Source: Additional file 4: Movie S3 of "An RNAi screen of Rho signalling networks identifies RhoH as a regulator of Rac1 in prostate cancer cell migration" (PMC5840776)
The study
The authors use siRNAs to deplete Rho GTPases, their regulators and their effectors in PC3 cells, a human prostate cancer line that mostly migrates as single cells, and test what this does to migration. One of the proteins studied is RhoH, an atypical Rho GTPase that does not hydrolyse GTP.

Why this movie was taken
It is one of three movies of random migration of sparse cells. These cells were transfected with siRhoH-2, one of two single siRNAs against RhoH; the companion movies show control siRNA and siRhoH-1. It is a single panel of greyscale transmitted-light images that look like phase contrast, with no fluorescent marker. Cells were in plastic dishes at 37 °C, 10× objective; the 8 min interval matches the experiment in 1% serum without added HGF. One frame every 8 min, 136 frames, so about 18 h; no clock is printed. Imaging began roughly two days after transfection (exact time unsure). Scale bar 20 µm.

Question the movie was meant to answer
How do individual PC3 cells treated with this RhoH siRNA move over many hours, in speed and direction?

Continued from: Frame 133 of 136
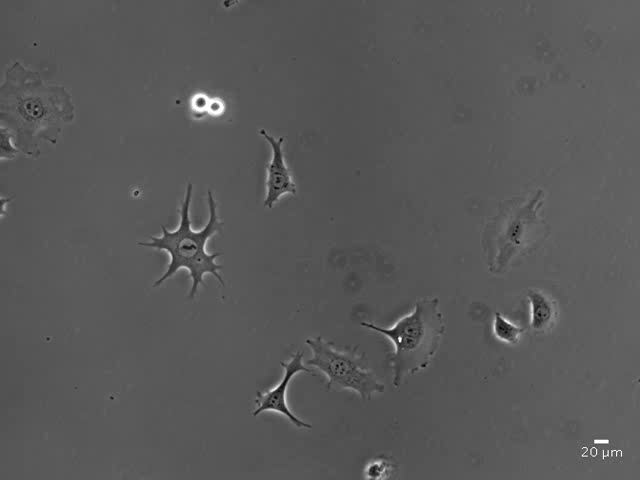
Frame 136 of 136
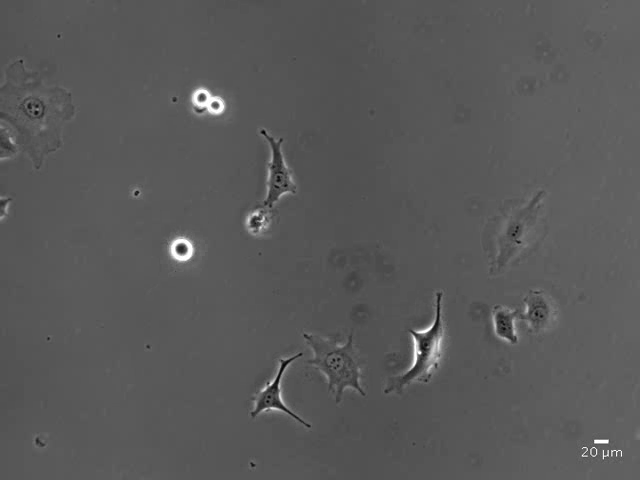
The left-hand flat cell, barely mobile all movie, lets go and is probably entering mitosis. Its arms sharpen while the nuclear bar persists; within the next 8 minutes nearly all its adhesions yield, leaving two thin strands, and by the end it is a smooth sphere. The bar therefore preceded rounding and more likely marked early mitosis, though whether it was chromatin or nucleolus remains unclear. The upper pair stays round for 24 minutes after becoming two-lobed, with neither daughter re-spread.

The lower central cell's 70 µm left arm recoils within 8 minutes, and its body shifts about 25 µm. Its broad front then narrows into a long, two-ended crescent that keeps only a thin lamella along its outer flank, so polarity weakens again. The flat daughter drops her lower-right extension, with little nuclear travel, and her twin withdraws from contact.

Throughout, these cells protrude readily but seldom keep one front; this movie alone cannot tie that to RhoH loss.

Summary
Single PC3 cells crawl by pushing out ruffling lamellae, gripping the dish and contracting to free their rears; in migrating cells generally, Rac, integrins and RhoA-driven actomyosin do this work. Here protrusion is frequent but one front seldom keeps control. The lower central cell stretches to about 155 µm by 3.9 h, later sweeps its front around its margin (about 8–9.6 h), and repeatedly splits its front beside a neighbour (13–16 h). The upper binucleate cell ends furthest from its start, yet also reverses. The large flat, sickle and wedge-shaped cells reshape between anchors with almost no travel. Released tails often recoil within 8 minutes, mostly changing shape rather than moving the nucleus.

Mitosis interrupts migration. The star cell rounds at 7.7 h and is two-lobed at 8.8 h; the small cell rounds at 10.4 h and is two-lobed at 11.5 h; the upper spindle cell is round by 16.5 h and two-lobed by 17.6 h. Each takes about an hour from rounding to two lobes. The left-hand flat cell ends as a sphere, probably in mitosis.

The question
These cells move slowly and unequally. The binucleate cell shifts about 285 µm net by 15.5 h (frames 1–117), about 18 µm/h. The lower central cell covers at least 860 µm, about 48 µm/h, yet ends only about 60 µm from its start. The flat cell and wedge cell end within about 20 µm of where they began.

Tracking cell outlines the same way in the companion movies gives median speeds of about 29 µm/h in control, 11 here and 9 with siRhoH-1 (27, 12 and 11 track pieces). Outlined area, halo included, is about 3500 µm² in control against 6000 and 7100. So with both siRNAs cells look flatter and slower. Directness over 2 h windows does not differ clearly (medians 0.52, 0.44, 0.53). Caution is needed: this is one field per condition, the control field is more crowded, pieces from one cell are not independent, and the tracker mostly loses the fast lower central cell. Knockdown cannot be seen. A review reports that RhoH promotes migratory polarity in a prostate cancer line by directing Rac1 and PAK2 to protrusions (PMC8072805), which fits broad but unproductive lamellae; this movie does not report Rac.

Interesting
1. Sister cells re-spread out of step after both divisions followed to re-spreading (frames 67–93), by about 32–40 minutes in the first and 16–24 in the second. A tilted spindle may give one daughter first access to the dish. The delay is clear, the cause a guess. Test: image tubulin, chromatin and paxillin in z-stacks, with control siRNA.

2. The lower central cell's front rotates around its margin (frames 61–73), giving movement with little net travel. Protrusive activity may spread laterally instead of being locked by a stable rear. I am confident of the sweep in this one cell, unsure of the mechanism. Test: Rac and RhoA biosensors, with and without RhoH rescue.

3. The two most mobile cells appear binucleate, though in the lower central cell paired nucleoli could mislead. Failed cytokinesis might produce cells with more traction, or this may be chance; confidence is low. Test: label nuclei and membranes, and compare binucleate frequency and migration after control siRNA, both RhoH siRNAs and rescue.

4. Encounters between neighbours are mixed: some end in withdrawal, others in lasting contact. In other work PC3 cells repel each other through EphA, Vav2 and RhoA (PMC4058079), but here several taut arcs form beside open substrate, so tension between anchors explains part of them. Test: score many collisions in control and RhoH-depleted cells.

